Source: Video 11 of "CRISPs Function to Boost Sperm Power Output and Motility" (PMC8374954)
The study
CRISPs are cysteine-rich secretory proteins of the male reproductive tract; sperm meet CRISP1 in the epididymis. The authors film sperm from Crisp1, Crisp2, Crisp4 and Crisp1/4 knockout mice and wild-type littermates, and measure tail waveform, beat frequency, amplitude and power dissipation.

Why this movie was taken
It belongs to the recombinant protein tests. A sperm from the cauda epididymis of a Crisp1 knockout mouse, exposed to 1 µM recombinant mouse CRISP1 in TYH medium, is tethered by its head to a glass slide while the tail beats freely, at 25 °C. Single-panel dark-field imaging, 20x objective, no fluorescent marker. Recorded at 400 frames per second for 10 s, with the first 1,000 frames analysed; about half the frames in this file are repeats, so its real time span is unsure. No printed clock or scale bar; the methods give 0.325 µm per pixel (512 × 512 pixels = 166.4 µm across). A mouse sperm is about 110 µm long. The paper does not mention the faint second object.

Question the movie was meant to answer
How does the tail of a Crisp1 knockout sperm beat after exposure to recombinant CRISP1, in shape, extent along its length and rhythm?

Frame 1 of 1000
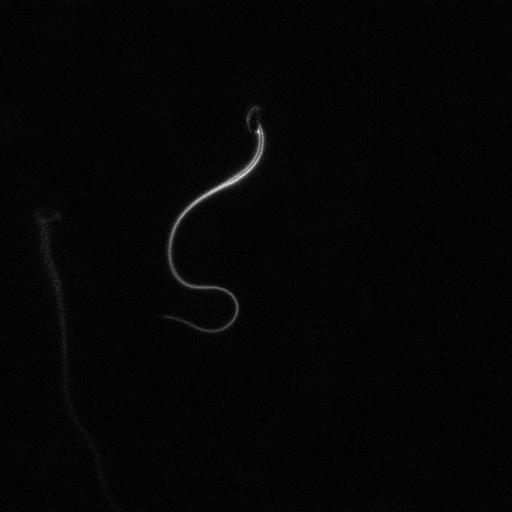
A single mouse sperm is held by its hooked head, leaving its flagellum as the only moving machine. Along the tail, dynein motors burn ATP to slide the axoneme's microtubule doublets. Because the doublets are anchored at the base and cross-linked, sliding becomes bending, and alternating activity on opposite sides normally sends bends toward the tip. Outer dense fibres stiffen the tail and taper along its length. The mitochondrial sheath wraps the midpiece, which scatters light strongly as a thick, double-edged segment behind the head; the principal piece beyond it thins and dims.

This male could not make CRISP1, which sperm normally acquire in the epididymis; in other work CRISP1 inhibits CatSper and TRPM8 channels, so it may set the calcium that shapes the beat. The experiment asks how the tail beats once the protein is supplied from outside.

Here the tail holds three alternating bends: a gentle one in the midpiece, a broad opposite one in the principal piece, and a tight one near the tip, as expected if the thinner distal tail bends more easily. Bending therefore spans nearly the whole flagellum, but one frame cannot show propagation or rhythm. The faint, blurred neighbour is probably a second, out-of-focus sperm.

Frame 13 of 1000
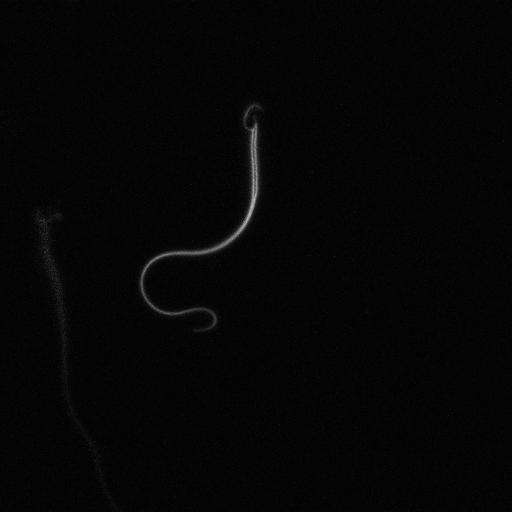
The flagellum is sending its bends from base to tip, the direct evidence of propagation that the first frame could not give. All three bends move together. The midpiece bend passes into the proximal principal piece and leaves the midpiece almost straight, the middle bend runs distally and tightens, and the last one nears the tip, leaving only a short hook beyond it. This steady advance fits dynein activity being handed along the axoneme, with each region bending and then relaxing as the opposing doublets take over. The middle bend probably sharpens because it enters a thinner, more flexible part of the tail.

The head stays in place and only rocks slightly, as expected if the tether takes up the reaction to the beat. The neighbouring sperm keeps its shape, so flow or drift is not moving the tail. No clear new bend has formed in the midpiece, so the cycle is incomplete and its frequency still unknown.

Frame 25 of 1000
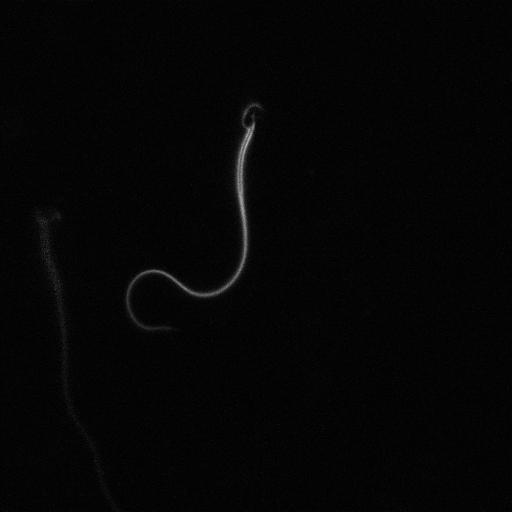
The flagellum is starting its next half-beat: the midpiece, almost straight before, now curves gently in the sense opposite to the bend it last released. Dyneins on the other side of the axoneme have probably become the dominant pull there, with doublets sliding against their anchorage at the neck. The curve builds gradually, as expected where the mitochondrial sheath and thick outer dense fibres resist bending, and the head tilts slightly with it.

Farther out, the released bend moves down the principal piece and tightens, supporting the idea that taper sharpens bends. The next bend travels into the end of the tail, while the old terminal hook shrinks and disappears at the tip, although the dimming end may be partly out of focus. Bends are thus replaced at the base as they are lost distally.

Since frame 1 the midpiece has reversed its curvature, roughly half a beat. Repeated frames prevent a firm frequency, and without an untreated sperm none of this can be credited to CRISP1.

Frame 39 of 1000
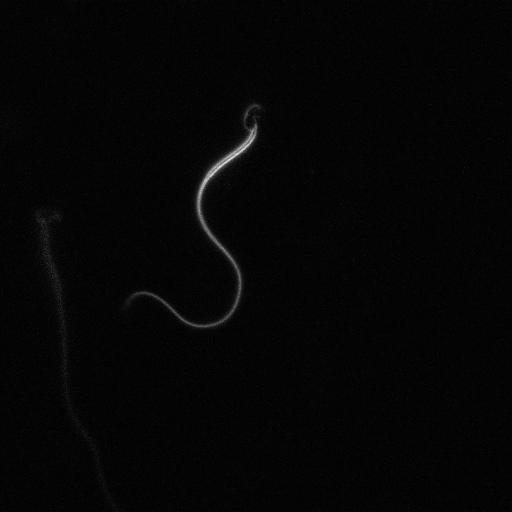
The flagellum has turned its slight midpiece curve into a full bend and is already starting the opposite one behind it. As the bend deepens to about 100°, its peak passes the end of the thick, double-edged midpiece into the proximal principal piece, while the segment nearest the neck first straightens and then curves back the other way. Dynein dominance has probably switched sides again at the base while the previous side still holds its bend farther along. The bend also seems to crawl out of the midpiece more slowly than bends run along the principal piece, as expected if the mitochondrial sheath and thick fibres resist bending; the head tilts only slightly in response.

Downstream, the principal-piece bend travels on and wraps from about 135° to 180°, becoming a fuller U without curving more sharply. The terminal arc runs off the tip, shortening to a small hook.

The new neck bend has the same sense as the midpiece bend in frame 1, so the beat is nearing one full cycle. Activity on both sides of the axoneme is clear, but whether the two half-beats are equal, or owe anything to CRISP1, remains open.

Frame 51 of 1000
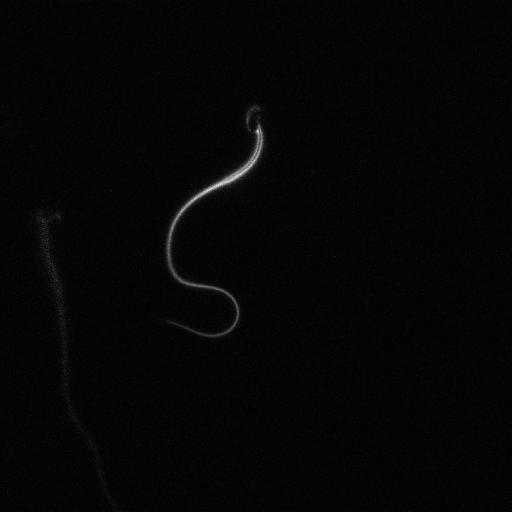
The flagellum has built the reversal at its neck into a full midpiece bend, so the dynein side that had just gained dominance at the base now probably controls most of the midpiece. The curve grows smoothly until it occupies nearly the whole double-edged segment, and the head rocks only slightly against its tether.

The bend ahead of it leaves the midpiece for the principal piece and becomes lopsided: its leading end sharpens almost to a corner while its trailing side stays broad. A single bend spanning a gradient of stiffness, with outer dense fibres thinning distally, would probably do this. Beyond it the U-bend folds tighter as it nears the tip, and the terminal hook opens out and is lost.

Three bends now alternate much as in frame 1, so about one cycle has passed in roughly 50 file frames. That suggests about 8 Hz if every frame is a real exposure, or about 16 Hz if half are repeats.

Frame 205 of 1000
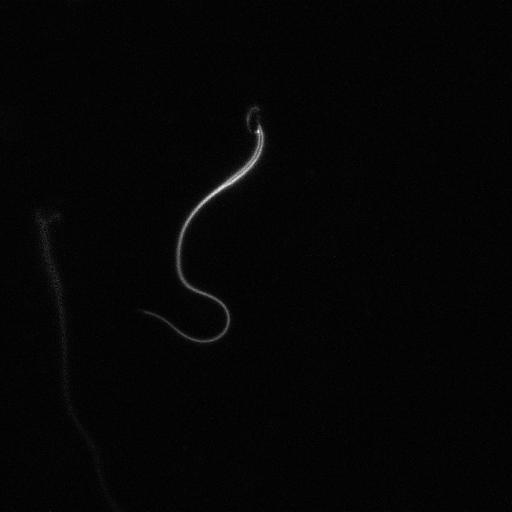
The flagellum is holding a fairly steady rhythm, repeating the same waveform over about three beats with no sign of fading or stalling. The tail returns almost to its frame 51 shape, at a slightly earlier phase, so a cycle takes nearer 52 file frames. That is about 8 Hz if each file frame is one exposure at 400 per second, close to the 7 Hz of other tethered mouse sperm (PMC8159377); counting half as repeats would give an improbably fast 15 to 16 Hz. Such regularity suggests a steady ATP supply and a stable set point, probably calcium and cAMP, for dynein switching.

The half-beats, left open earlier, are unequal at the neck: over the first 10 µm one sense turns the tail by 30 to 40°, the other by only about 20°. The weaker bend is not shallow for long. By the end of the midpiece it equals or exceeds the first, turning 50 to 60° in most beats but only about 38° in the latest one. Unequal dynein drive, asymmetric outer dense fibres or the head tether could each bias the neck. Both bends still travel to the tip.

The neighbouring sperm stays motionless, so the beat is self-generated; an effect of CRISP1 still needs an untreated comparison.

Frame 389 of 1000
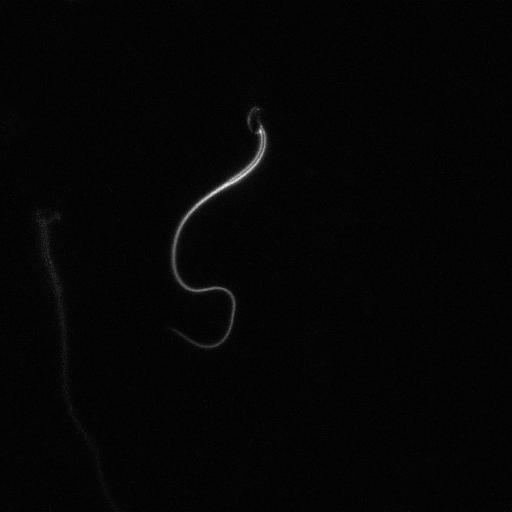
The flagellum has passed through two slow, altered beats and is now recovering its usual wave. The cycles starting at the neck near frames 237 and 309 took about 71 and 61 file frames instead of about 51. In both, the strong neck bend kept its usual size, near 40°, but the reverse bend was weak: across the distal midpiece and proximal principal piece it turned the tail only about 23 to 28°, against 50 to 60° in the opening beats. That shallow curve then lingered until the next neck bend swept it outward, and the principal piece carried it as a long, gentle arc; near frame 285 it ended in a sharp corner and an almost straight distal stretch. One half-beat thus faltered while the other persisted, as if dyneins on one side were less active or switched late.

The tail advances smoothly through every image, so repeated frames cannot have produced this. A brief change in calcium or cAMP, or contact at the tether, could have. Falling ATP is a poor fit, because near frame 375 the reverse bend returns to about 56°.

The beat ending here is still slightly long, nearer 60 frames than 52, but bends again start near the neck and leave at the tip. The one-sided neck curvature persists throughout.

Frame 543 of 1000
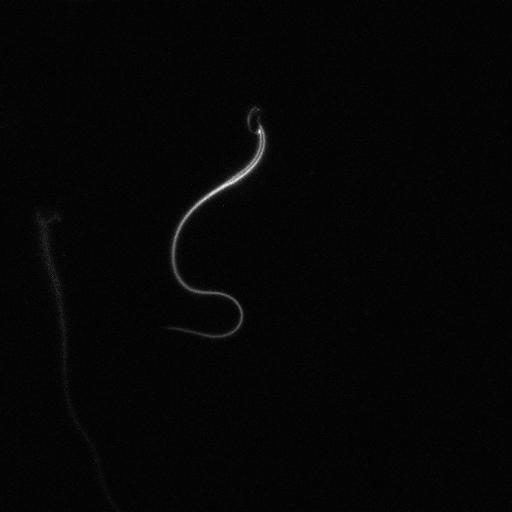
The flagellum has recovered its normal tempo: its latest beats take 48 to 55 file frames, so a cycle is again near 51, or about 8 Hz if each file frame is one exposure. The slow beats seen before frame 370 were therefore a passing change, which argues against steadily falling ATP and for a transient fault or shift in dynein switching. The reverse bend of the distal midpiece is mostly back to about 60°, though one beat near frame 476 made it only about half as deep without slowing. A shallow reverse bend alone is thus not enough to delay the cycle.

The base is highly reproducible. At matching phase, the midpiece and proximal principal piece nearly overlay frame 389, and the neck still bends strongly in one sense and shallowly in the other, so this bias is probably built into the cell or its tether. The distal tail varies more: its last bend is now rounder and the end beyond it straighter, where before it was boxier. The visible tail keeps the same length, about 116 µm, in both frames, so tilt out of the image plane explains little of this; thin, flexible distal segments probably respond more to small differences in dynein timing or fluid drag. Bends still run off the tip, so motility is sustained, but CRISP1's contribution remains untested here.

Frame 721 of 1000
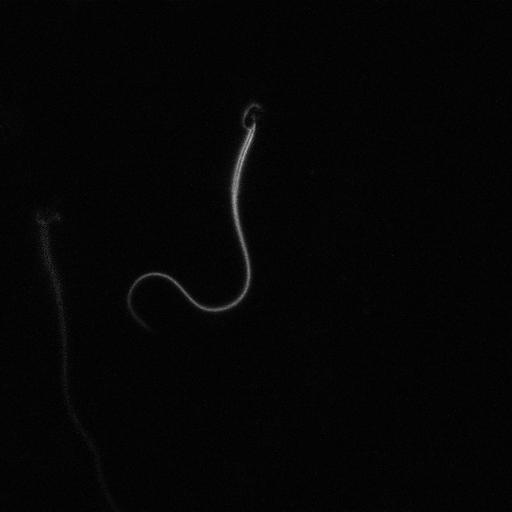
The flagellum still beats with the same wave and shows no sign of running down. The different shape from frame 543 is only a different phase: about three beats later, just after frame 690, the tail passes through nearly the frame 543 shape again. The latest beat also closes within 50 file frames, with the middle bend very slightly ahead. A cycle is therefore about 50 frames, roughly 8 Hz if each file frame is one exposure, although neck bends have come anywhere from 40 to 55 frames apart. This further weakens the idea of falling ATP and suggests that dynein cycling and its calcium and cAMP set point are stable on average.

Within this beat, the neck again curves strongly in one sense. The opposite bend starts shallow there but is already comparable by the end of the midpiece, so the bias persists and stays local to the neck.

The base repeats almost exactly, but the last bend is tighter than one beat earlier and brings the end closer in. The whole tail, about 116 µm, can still be followed to its tip, so the end has curled rather than shortened or left the image plane. This supports a more variable distal tail. CRISP1's contribution remains unresolved.

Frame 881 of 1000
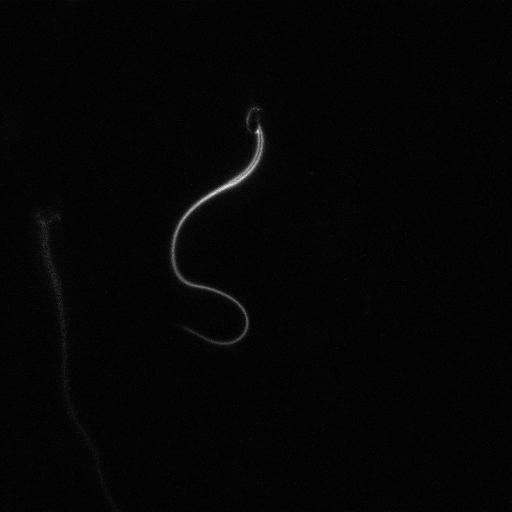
The flagellum is still beating with the same wave, and at matching phase its shape has hardly changed. At frame 856 the tail retraces its frame 721 shape almost exactly, from the midpiece to the fading end hook. The distal variability noted earlier is therefore probably partly phase mismatch, and the thin tail can follow the base faithfully.

Tempo varies more than shape. The matching shapes are 135 frames apart, three beats of about 45 frames, so the tail sped up slightly; the beat that began near frame 724 took only about 41. The latest beat is longer, 50 to 54 frames, with the principal-piece bend and the terminal U lagging. It also has the deepest reverse bend of this stretch, about 64° across the distal midpiece and proximal principal piece against about 40° in the faster beats, so a larger half-beat may simply take longer to complete. Images advance smoothly, so this is real variation in dynein cycling; other tethered mouse sperm also vary widely in cycle time (PMC8159377). The average here, about 47 frames, is roughly 8.5 Hz if each file frame is one exposure.

The neck's one-sided curvature also persists. Sustained bending to the tip argues against ATP running down, but without an untreated sperm it cannot show what CRISP1 contributed.

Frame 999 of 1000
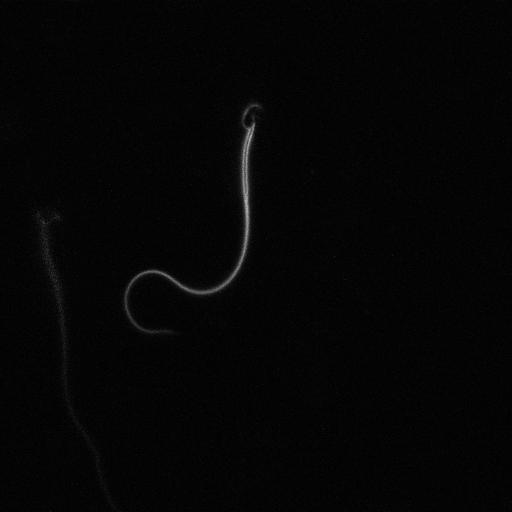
The flagellum ends the recording still beating steadily, with no sign of running out of energy. Its final beat slightly overshoots one cycle in 50 file frames, and the neck and midpiece nearly recover their frame 881 shape about 96 frames, or two beats, later. A cycle is therefore near 48 frames, roughly 8 Hz if each file frame is one exposure, so dynein cycling has not slowed.

In this beat, the strong neck bend fills the midpiece, moves into the principal piece and leaves the midpiece nearly straight before a shallow opposite curve starts at the neck. The neck bias thus lasts to the end, with the head rocking against its tether.

When the base matches frame 881, the terminal U swings less widely, so phase mismatch alone does not explain the distal variability. The visible tail keeps its full length, about 115 µm, so tilt out of the image plane adds little; the flexible distal tail probably amplifies small differences between beats.

This knockout sperm in CRISP1 therefore sustains full-length, base-to-tip waves with a one-sided bias at the neck. Whether CRISP1 changed them requires untreated knockout and wild-type sperm.

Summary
A flagellum is a self-switching motor: dyneins slide anchored microtubule doublets, opposing sides take turns, and the resulting bends travel outward. In this tethered knockout sperm, bends arose near the neck, crossed the stiff midpiece, usually tightened in the thinner principal piece, and left at the tip. They moved at about 1.3 µm per file frame out of the midpiece and 1.7 to 1.9 along the principal piece, and two to three alternating bends occupied the 115 µm tail from frame 1 to frame 999.

The tail made about 19 beats, averaging 51 to 52 file frames: about 8 Hz if each file frame is one exposure at 400 per second. That fits the 7 Hz of other tethered mouse sperm (PMC8159377) and the 4.7 to 7.7 Hz captioned for this paper's other movies; a doubled rate from repeated frames does not. Two cycles starting near frames 237 and 309 lasted about 71 and 61 frames, because the reverse bend beyond the neck was weak and lingered. Near-normal bending resumed by about frame 375, and the last 300 frames ran slightly faster, about 47 frames per beat, arguing against ATP exhaustion.

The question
Partly answered. After exposure to CRISP1, this knockout sperm beats with alternating waves that travel from base to tip and involve the whole flagellum, including the midpiece (frames 1, 13, 25, 39 and 51). The first 10 µm bend by about 35° in one sense and 20° in the other; by the end of the midpiece the two are comparable in most beats. The rhythm is sustained but not perfectly steady: most beats take 41 to 56 file frames, with the two slower, altered beats between about frames 237 and 370. Absolute frequency stays uncertain, because the other movies' file periods do not scale exactly to their captioned rates.

The movie alone cannot show whether CRISP1 restored or changed anything. The paper's example of an untreated Crisp1 knockout sperm (Video 5) also sends full-length waves from base to tip, bends its midpiece deeply and favours one sense at the neck, at about 54 file frames per beat. None of these features can therefore be credited to CRISP1 from single cells.

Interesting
1. The sperm changed its beat for two cycles, then recovered: the neck bend kept its size while the opposite bend faltered. A brief calcium change, interference at the tether or a lapse in dynein switching on one side could explain this. I am fairly sure of the event but not its cause. The untreated wild-type example (Video 1) also has a few isolated long beats, so such lapses need not involve CRISP1. Film tethered sperm with a fast calcium indicator, with and without CRISP1 and a CatSper blocker.

2. The strong neck bend appears to curve away from the head's hook. In other work on hyperactivated mouse sperm, CatSper activation favours bends toward the hook and calcium release from stores favours bends away from it (PMC4440731), so the bias may reflect calcium handling; asymmetric outer dense fibres or the tether are alternatives. The untreated knockout example leans the same way, which weakens any link to added CRISP1. The bias is clear, its direction relative to the hook moderately so. Measure signed curvature in many sperm, tethered and free, while varying calcium and CRISP1.

3. The distal tail varied more than the base, as when frames 881 and 977 matched near the neck but not in the terminal U. The visible tail length stays constant within about 1%, so out-of-plane tilt is probably minor, and flexibility that amplifies small differences between beats is more likely; confidence is moderate. Three-dimensional tracking at known frame timing would test this.

